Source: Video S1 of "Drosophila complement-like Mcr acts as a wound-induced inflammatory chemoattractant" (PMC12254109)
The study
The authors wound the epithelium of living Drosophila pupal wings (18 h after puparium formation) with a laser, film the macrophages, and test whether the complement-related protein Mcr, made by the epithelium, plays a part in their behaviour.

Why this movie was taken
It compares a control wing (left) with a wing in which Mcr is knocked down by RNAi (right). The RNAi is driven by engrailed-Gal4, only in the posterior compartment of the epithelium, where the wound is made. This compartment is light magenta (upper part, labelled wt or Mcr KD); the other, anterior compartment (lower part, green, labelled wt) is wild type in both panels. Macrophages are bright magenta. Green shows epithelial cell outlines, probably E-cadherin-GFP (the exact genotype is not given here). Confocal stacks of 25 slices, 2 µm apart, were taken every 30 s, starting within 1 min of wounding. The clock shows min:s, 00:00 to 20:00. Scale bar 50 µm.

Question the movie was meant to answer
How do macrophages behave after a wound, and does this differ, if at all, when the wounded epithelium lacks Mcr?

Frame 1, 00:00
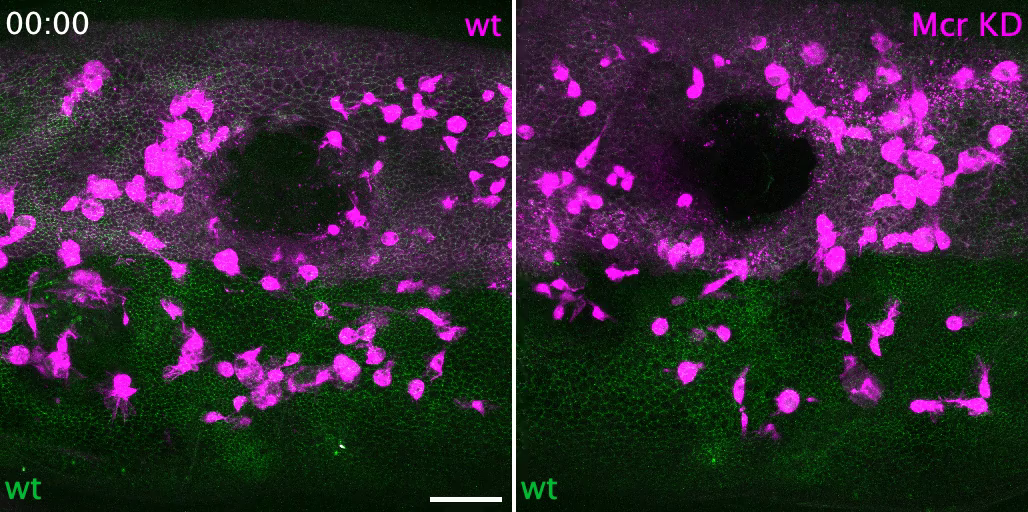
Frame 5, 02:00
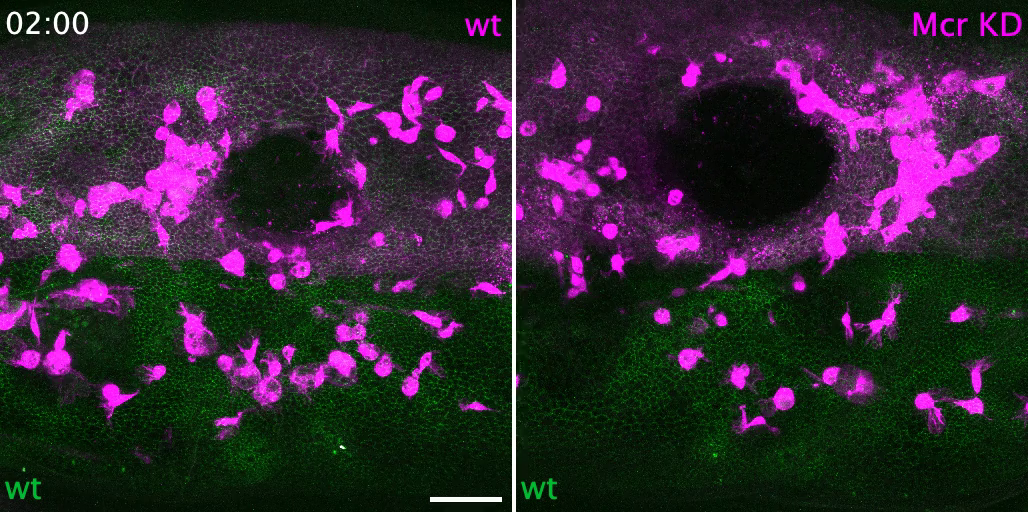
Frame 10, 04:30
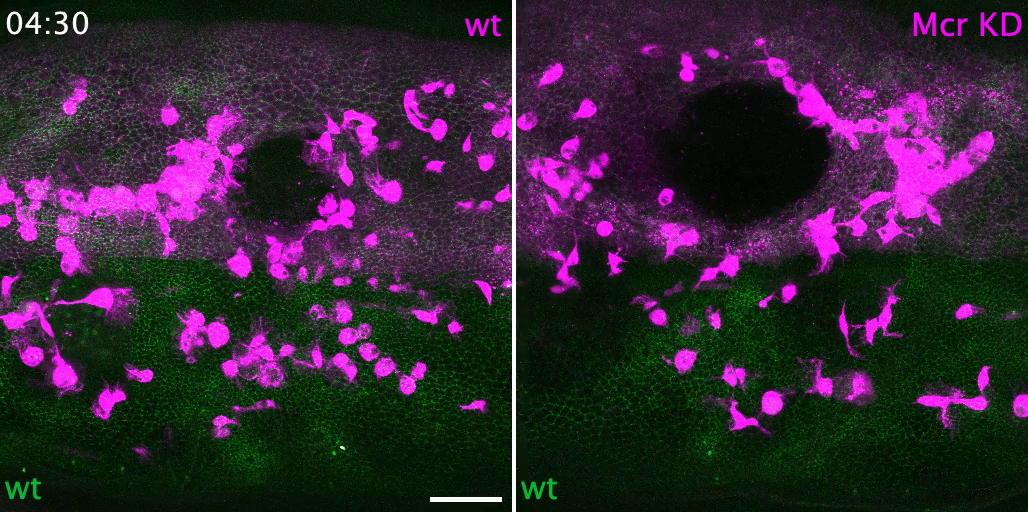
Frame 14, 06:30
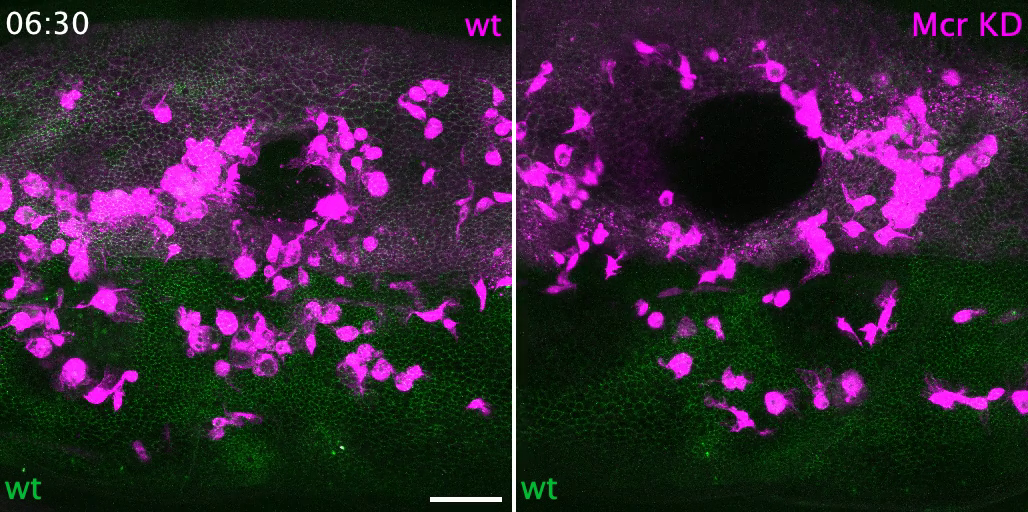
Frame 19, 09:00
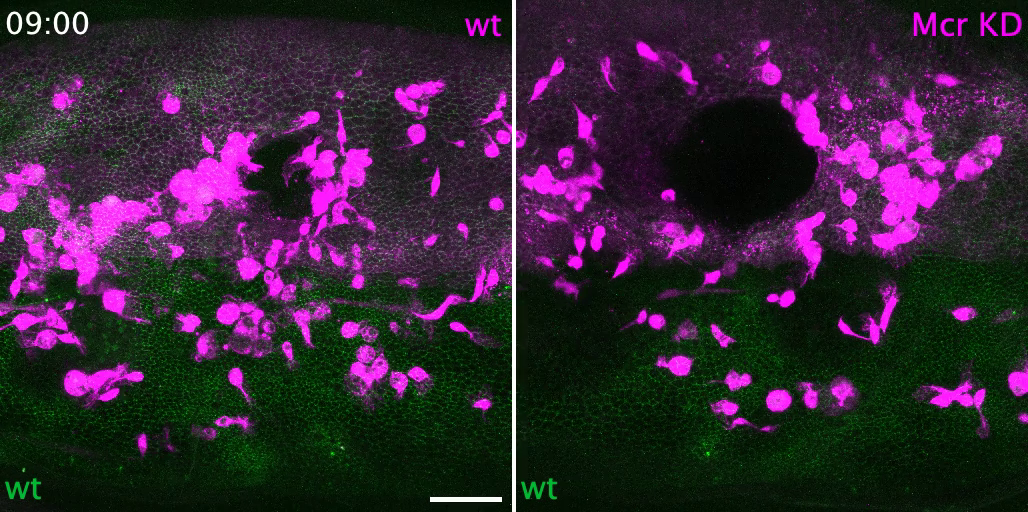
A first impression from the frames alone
Knockdown wound widens for the first 2-3.5 min while the control narrows, before macrophages cover either. Seen: gaps that begin at similar size diverge at once, the knockdown reaching nearly 120 µm while the control shrinks. The timing makes absent macrophages an unlikely cause. Established: Mcr is also a septate junction component, and early wound expansion is commonly tissue recoil. Inference: Mcr loss may change epithelial tension, adhesion or survival of edge cells, giving a mechanical phenotype separate from immune signalling. A stronger laser hit or an edge still dying after the ablation is an alternative.

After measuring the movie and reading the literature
Mcr-depleted wound widens early; control wound shrinks
In one of three Mcr-knockdown wounds filmed by the authors, the gap pulls open by about half its area in 3 minutes while the control wound shrinks; the other two do not widen, and why this one does is untested.

What cannot be settled comes first: laser energy is not reported, and no replicate matched for wound size is available, so the cause is untested. Early widening is seen in 1 of 3 independent Mcr-knockdown wounds.

Within this movie the first reader saw correctly. The knockdown gap is steady for 30 s, grows from about 6000 to 8900 µm² by 3 min, then eases to about 6700; the control falls from 5100 to 3400 µm² in the same 3 min. Tissue moves too: 52 µm from the centre the knockdown epithelium goes outward by about 6.6 µm on average, the control inward by 5.7 µm, and the outward motion fades with distance (averages mine). The opening is uneven. Three of eight directions move inward as the wing shifts about 6 µm, and most of the tissue opening is along one axis. Fixed-grid tracking gives a smaller outward total and slight inward motion in the first 30 s. At the loosest threshold the growth is only 11%.

The other movies split the finding. The second full-knockdown wound (S2/S3, apparently one wing) stays within 0.99-1.06 of its first area for 25 min, and the half-knockdown wound in S4 shrinks from the start. Poor contraction is therefore what the knockdown wounds share: neither of two full-knockdown wounds closes, and the half-knockdown one closes slowly. One Nrx-IV and one Cora knockdown wound contract like control, which speaks against a general septate-junction defect.

I judge the widening most probably (about 60%) to be recoil and clearing of damaged cells round a larger or harder laser hit. All three knockdown wounds start about 1.2-1.5 times larger than their controls, and two lasers are named. A role of Mcr in contraction stays open (about 25%). Against it, wild-type and knockdown sides of the S4 wound move in equally, the Mcr mutant embryo wound in Fig. S2A shrinks by 25 min, and paired control wounds in Fig. 4E shrink only modestly.

The paper outlines persistent knockdown wounds in Figs 1 and S2, but I found no wound-size measurement. The nearest work opened reports wound and tissue-mechanics defects in septate-junction mutant embryos and slow dorsal closure without altered tension in Mcr mutants. The same group measures embryonic closure from maximal extension, so a delayed maximum is ordinary. What is new is a small, unreported case. Area curves from energy-matched wounds would decide it.

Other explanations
1. Mcr loss weakens the early contraction of the epithelium, so recoil is unopposed (about 25%). For: 2 of 2 full-KD wounds do not close and 1 of 1 half-KD wound closes slowly; the control moves inward within 30 s. Against: widening in only 1 of 3; all 3 KD wounds start about 1.2-1.5x larger than their controls; in S4 the wild-type and KD sides move in equally (31 to 20 and 32 to 20 µm; crude sectors); the Mcr mutant embryo wound in Fig. S2A shrinks clearly by 25 min.
2. General septate-junction mechanical defect (about 5%). Against: 1 Nrx-IV and 1 Cora wound contract normally (knockdown strength not checked); septate-junction mutant embryos show similar tension in laser cuts (PMC9553006). For: kune mutant epidermis relaxes faster (review PMC8006247).
3. Missing macrophages (<5%): divergence starts within about 1 min, though a few macrophages already sit on the control rim.
4. Imaging artefact (<5%): thresholds, focus proxy, kymographs and tracked tissue speak against it; the z-stack itself was not available.

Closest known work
Nearest opened: PMC8006247 (passages), a review describing Carvalho et al. 2018 (original not read): embryos lacking several septate-junction genes fail to close wounds, and kune epidermis relaxes faster after laser cuts. Same: junction-protein loss alters wound mechanics. Differs: embryo; Mcr not named in the wound passages I read. PMC9553006 (passages): Mcr, cora and Nrx-IV mutant embryos close the dorsal gap slower and tear, with similar tension and lower E-cadherin; a developmental gap, not a wound. PMC9616804 (passages): same group, measures embryonic closure from 'maximal extension', so a delayed maximum is expected; Piezo, not Mcr. PMC11449448 (passages): pupal-wing wound area curves; wounds of 700-1100 µm², far smaller than here. PMC8476025 (abstract only): damage zones round laser wounds. PMC12254109: source, opened. Left as new: only an unreported, single-wound widening after Mcr knockdown in the pupal wing, and poor contraction of two full-KD wounds.

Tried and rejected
Threshold, focus and display artefact: unlikely. Pure translation of the wing: present (about 6 µm) but does not explain opposite E and W movement. Not run or not possible: energy-matched replicates, single-junction cuts, tracking of single edge cells, pre-wound frames for S1, check of KD strength. One script returned no output and was rerun (then 17). Late Cora areas (frame 31 on) are segmentation leaks, discarded. S4 sector test is crude: the control closes off-centre.

